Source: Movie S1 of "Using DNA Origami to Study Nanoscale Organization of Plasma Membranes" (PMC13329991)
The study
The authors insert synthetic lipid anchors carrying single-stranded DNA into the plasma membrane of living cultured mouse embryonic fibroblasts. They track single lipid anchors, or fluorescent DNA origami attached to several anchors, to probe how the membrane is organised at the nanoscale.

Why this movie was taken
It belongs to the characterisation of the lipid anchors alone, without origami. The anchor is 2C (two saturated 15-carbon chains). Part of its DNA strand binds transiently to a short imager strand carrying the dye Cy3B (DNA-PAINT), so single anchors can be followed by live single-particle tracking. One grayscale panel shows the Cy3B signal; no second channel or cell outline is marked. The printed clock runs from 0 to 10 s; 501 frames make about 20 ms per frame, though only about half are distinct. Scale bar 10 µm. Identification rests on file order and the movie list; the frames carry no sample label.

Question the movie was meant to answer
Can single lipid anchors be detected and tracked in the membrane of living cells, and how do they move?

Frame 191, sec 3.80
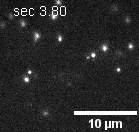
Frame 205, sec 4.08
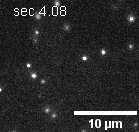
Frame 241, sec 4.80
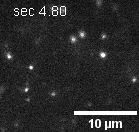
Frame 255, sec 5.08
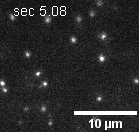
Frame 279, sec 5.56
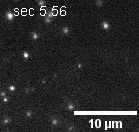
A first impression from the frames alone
One continuously lit anchor roams, arrests for about 0.28 s, then roams again. Notes: the anchor is unbroken from 4.04 s, steps about 0.23 µm per 20 ms, holds within about 0.03 µm from 4.94 to 5.20 s, then moves about 0.5 µm at unchanged brightness and goes dark by 5.32 s. The sheets show it in the same place at 5.08 and 5.14 s. Without a dark gap or a brightness step, replacement by a fixed molecule is unlikely. Established: outer-leaflet GPI-anchored proteins pause transiently in other cells. Inference: this two-chain saturated guest meets a reversible trap (actin-linked protein, adhesion-associated crowding, ordered lipid) or its DNA briefly touches the glass. The background does not mention this two-state motion.

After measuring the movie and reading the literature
A roaming lipid anchor stops, then moves on
In one of 117 tracks with mobile stretches, a fluorescent lipid anchor in a cell's outer membrane roamed near the cell edge, stood still for about 0.3 seconds and roamed on; about 0.4 seconds before stopping its spot had become brighter and broader at the edge, perhaps because it passed to the cell's underside, which was not tested directly.

What cannot be tested comes first. The movie has no actin or adhesion marker, no anchor-free control and no height calibration, so the cause of the stop is unknown. The test of the edge route that could be run was not significant.

The stop itself is real: 1 hard arrest among 117 tracks with mobile stretches, with two weaker candidates. The anchor appears at frame 203, roams at apparent D 0.6-0.7 µm²/s, holds one point from frame 248 to 261 and roams again until it goes dark after 266. While held it scatters by 8-17 nm per axis, no more than stuck spots. None of 60,000 Brownian windows was as still. There is no gap and no doubling at stop or restart. Frames are not repeated and neighbours keep moving.

The first reader missed an earlier event. At 229-230 the spot becomes about 45% brighter and widens from 1.17 to about 1.6 pixels; at rest it is still 1.41. This happens at the limit of the mobile ground, which resembles the edge in Fig. 1d left, stated to be this cell. Other mobile spots kept their width, and only 2 of 42 other mobile frames on the same ground were as broad, so neither a focus jump nor a fixed blur explains it well. Stuck spots outside the cell are also broad. My inference is a change of height, perhaps passage to the underside, followed by brief holding there.

Against the route: joint steps occur in 2 of 9 edge-touching tracks and 1 of 30 others in the right half, p about 0.13, and the second case may be two overlapping spots. No stuck spot lay under the right half of the cell for comparison. Stuck spots varied in width over time, some mobile spots near the edge are broad, and a ruffle remains possible.

Origami showed bracketed arrests in 2 of 3 movies, but noise and linking faults inflate those counts. No second single-anchor movie exists.

The paper calls single anchors mainly free and plots run-stop-run cycles only for origami. Nearest known work already states that phospholipids pause rarely (PMC5691105; also). Adhesion slowing and dye sticking are known too. The arrest is one new example of a known kind; a nanodomain trap is not singled out. The edge route is a lead at about 35%, for the authors' raw tracks with the 6-FAM edge mask and a z-calibrated lens.

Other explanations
1. Membrane trap (ordered lipid, actin-linked protein, adhesion crowding), the first reader's view. FOR: known kind; focal-adhesion components slow some lipids (PMC7662714). AGAINST: nothing direct, no marker; rare (1 of 117). 40%; overlaps with the underside route.
2. Replacement by a fixed emitter: needs two same-frame hand-overs; no gap or doubling. <3%. The pair of apparent arrests in track 190-236 does look like such a mixture.
3. Brownian chance: 1 of 36,600 simulated tracks with a 10-frame window <45 nm, 0 of 60,000 at the target's tightness. Excluded.
4. Repeated frames or stage motion: all frames differ; neighbours keep moving. Excluded.
5. Second dye explains the frame-229 step: peak amplitude falls while width rises; a co-moving pair would have to last 38 frames. About 10%.
6. Local ruffle or brief height change without passage to the underside: not excluded, about 25%. Global focus jump and fixed local blur: unlikely.

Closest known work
Nearest, PMC5691105 (passages read): GPI-anchored prion protein and Thy1 alternate between motion and immobility; it states that phospholipids and gangliosides show transient immobile periods under 5% of time, and summarises CD59-cluster STALL (0.57 s). Same: reversible arrest of outer-leaflet lipid-anchored molecules, rare for lipids. Left as new: only that a synthetic two-chain DNA anchor does it once in MEFs, with a preceding width step.
PMC9463655 (passages read): rare transient trapping (<1% of time) of single phospholipids, possibly from local 3D membrane structures. Differs: gold label, PtK2, microseconds.
PMC7662714 (passages read): SM and GM1 slow in focal adhesions, PC and cholesterol not; FCS, no single arrests.
PMC3774629 (passages read): dyes stuck to substrate appear as immobile molecules, Cy3 tested. No roam-stop-roam.
PMC10356854, PMC8295357 (abstracts in search only): DNA-PAINT tracking. No abstract in my searches described single-lipid passage around a cell edge; the search was limited.

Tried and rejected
Repeated frames (1), chance (21, 37), fixed-emitter replacement (37), re-used trap (14), global focus jump and fixed local blur (41). Edge association of the width step: tested, not significant (40). A wider screen of 112 tracks >=16 frames, not restricted to mobile ones, passed four: the target, one interior track, one immobile spot and one likely overlap of spots (14). Tracks starting or ending immobile and the 190-236 pair cannot be separated from linking faults (21, 32). First origami run failed without output (26), repeated with a faster localiser (32, 44); weak contrast and many false detections limit these rates (33).

